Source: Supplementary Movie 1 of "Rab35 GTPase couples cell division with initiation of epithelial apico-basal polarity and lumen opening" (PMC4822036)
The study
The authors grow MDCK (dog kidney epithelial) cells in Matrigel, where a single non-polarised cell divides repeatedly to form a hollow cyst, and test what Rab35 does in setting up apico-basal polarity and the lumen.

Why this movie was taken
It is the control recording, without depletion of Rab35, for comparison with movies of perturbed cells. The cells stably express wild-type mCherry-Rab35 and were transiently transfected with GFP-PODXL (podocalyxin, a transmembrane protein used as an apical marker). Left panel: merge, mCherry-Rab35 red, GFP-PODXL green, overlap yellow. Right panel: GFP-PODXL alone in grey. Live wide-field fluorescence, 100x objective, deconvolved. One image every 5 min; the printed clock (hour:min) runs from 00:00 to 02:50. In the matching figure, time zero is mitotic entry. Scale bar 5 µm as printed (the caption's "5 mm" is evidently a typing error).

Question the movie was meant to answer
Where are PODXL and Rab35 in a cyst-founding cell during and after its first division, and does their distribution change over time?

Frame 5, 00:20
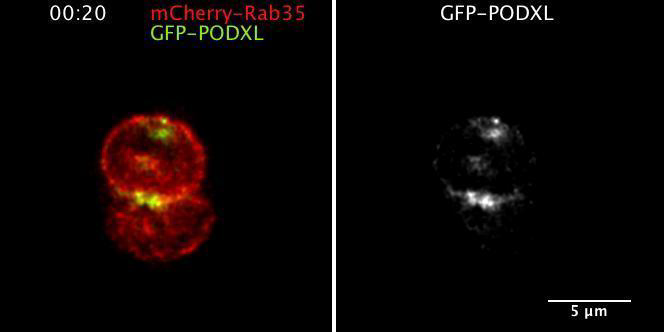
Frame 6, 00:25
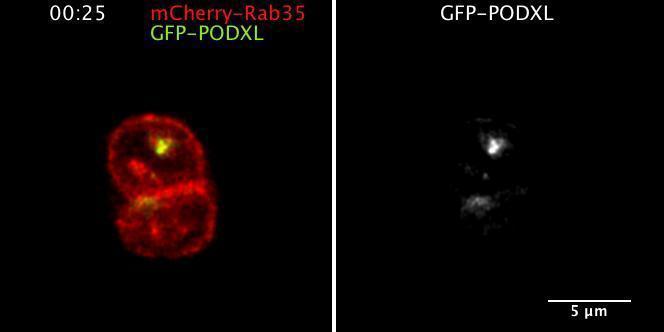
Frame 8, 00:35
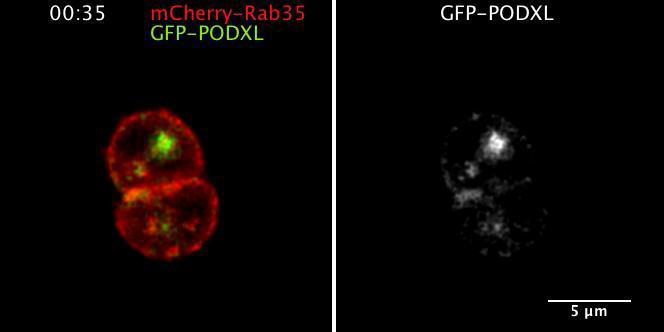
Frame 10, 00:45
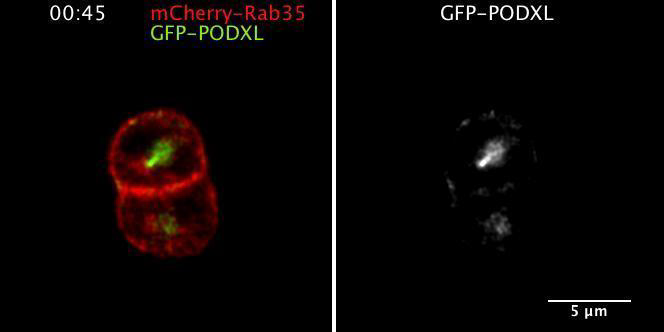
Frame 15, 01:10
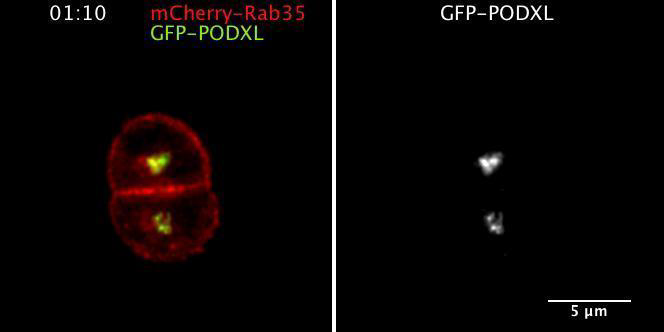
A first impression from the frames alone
Rab35 overlap with the PODXL pool seems to come in two phases: present at 00:25-00:30, low at 00:35-00:55, present again from about 01:05. Seen: the compact pool overlaps Rab35 at 00:25, is almost pure PODXL from 00:35 to 00:55, then regains Rab35 at about 01:00-01:10 and keeps it through export. The sister's pool also gains overlap at about 01:05-01:10, though less steadily. Inference: Rab35 may accompany incoming PODXL carriers, leave a holding compartment, and be reloaded before export, perhaps on a timer common to both daughters. The notes describe only the later rise as a route to export. Per-frame display scaling and neighbouring Rab35 endosomes could mimic part of this.

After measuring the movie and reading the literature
Apical cargo overlaps Rab35, loses it, regains it
In one of the two daughters of a single dividing kidney cell, the internalised apical cargo overlaps Rab35 early, loses most of that overlap for about 20 minutes, and regains it as the cargo cloud comes together with a nearby Rab35-rich spot.

Limits first: this is one daughter of one cell in one displayed plane. No second wild-type two-colour movie, z-stack, raw intensity or endosome marker exists in the set, so cause cannot be tested.

A newly divided MDCK cell pulls podocalyxin (PODXL) from its surface, gathers it inside each daughter, then delivers it to the contact between them, where the lumen will open. The first reader saw Rab35 overlap the gathered pool, vanish and return.

In 1 of 2 daughters a high-low-high course is there. Brightness is stretched frame by frame, so I compared pool Rab35 with membrane Rab35 in the same frame. Pool over rim is 1.91 at 00:25, about 0.96 at 00:45-00:50 and 1.86 at 01:10; over the junction it is 0.95, 0.50-0.55 and 1.08. A fixed disc agrees, lowest at 00:40. Red is not copied from green. Rab35 does not vanish in the trough, and against falling cytosolic Rab35 the early phase is weak. The sister has no early phase and a weak, uneven late rise. A shared timer is not supported.

Unloading and reloading is one reading; I favour another, modestly (55%). At 00:25 there are two Rab35 spots: one on the PODXL pool, another about 30 pixels away with almost no PODXL. An arm of PODXL reaches the second at 00:40-00:45. From 00:50 to 01:10 the centroids close from 18 to 4 pixels and overlap rises from 0.06 to 0.60, while total interior Rab35 changes little until 01:05. So the return may be mainly PODXL joining an existing Rab35-rich site. Three measurements go against this: pool Rab35 starts rising against the rim at 00:45-00:50, before the centroids close; pool, spot and total all dip at 00:35, as a focus shift might cause; and total Rab35 jumps at 01:10 together with the overlap.

With mutant PODXL that cannot bind Rab35, the one usable pool loses early Rab35 and does not regain it, but relative to cytosol it changes little. That is a hint only.

The paper places the meeting at the receiving membrane. Its Figure 4c shows this cell's pool green at 00:35 and 00:50, yellow at 01:35, without comment; Figure 2a shows Rab35 in the pool before division and little after. Rab35 on PODXL-related vesicles is already reported, and a review describes stage-specific Rabs in PODXL transport; the primary screen was not opened. What remains is a modest single-cell lead on sequence.

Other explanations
(a) True unload-then-reload of one PODXL endosome, as the first reader inferred: about 25%. For: about twofold dip and recovery against rim and junction; the rise begins before the centroids close. Against: a separate Rab35 spot exists and the pool meets it. A timer common to both daughters is not supported (0 of 1 sisters has the early phase).

(b) Display scaling or colour leakage only: about 5%. Scaling is real but cancels within a frame; red does not follow green.

(c) Focus or projection, with Rab35 endosomes passing over or under the pool: about 15%. Rim width is 12-18 px early and about 10-11 px after 00:55, so a change of shape or focus across the trough is possible; there is no z-stack. The simultaneous dip at 00:35 in pool, spot and total fits this partly.

(d) Early phase merely high post-mitotic cytosolic Rab35: contributes (82 to 42), but not alone; at 00:25 the pool is 2.1 times cytosol with a coincident red peak.

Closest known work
Nearest: PMC4822036 (source, opened): same cell, Fig 4c green-then-yellow pools. Left as new: the early phase (1 of 2 daughters) and the measured meeting with a second Rab35 spot.
PMC7360740 (opened in part): IRSp53-positive vesicles in early MDCK cysts carry PODXL, RAB11a or RAB35. Same: intracellular Rab35 on that vesicle class. Differs: fixed cells, no time course.
PMC9289151 (review, opened in part): Rab35 on apical vesicles; Mrozowska and Fukuda 2016 found Rabs acting at different stages of PODXL transcytosis. That paper, PMC4862332, was not opened and could lower the novelty.
PMC10212091 (opened in part): zebrafish; Rab35 mainly at cell boundaries; no two phases in the passages read.
PMC4163657, PMC4976216, PMC4873671 (abstract openings only): Rab35 on recycling endosomes in PC12 cells; FIP5 endosome targeting to the AMIS; apical recycling cargo at a perinuclear compartment.

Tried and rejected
Per-frame scaling as full cause: rejected by within-frame ratios. Green-to-red leakage: rejected by uncoupled red and green and the blue check. Same two phases in both daughters: came out against. First rim measure failed (NaN), redone with radial rays. Early lower-daughter 'pool' at 00:20-00:25 rejected as residual PODXL at the junction. Movie 3 upper pool not used because it touches rim and junction. Withdrawn on re-check: that Rab35 at the second spot stays steady throughout; it dips at 00:35.

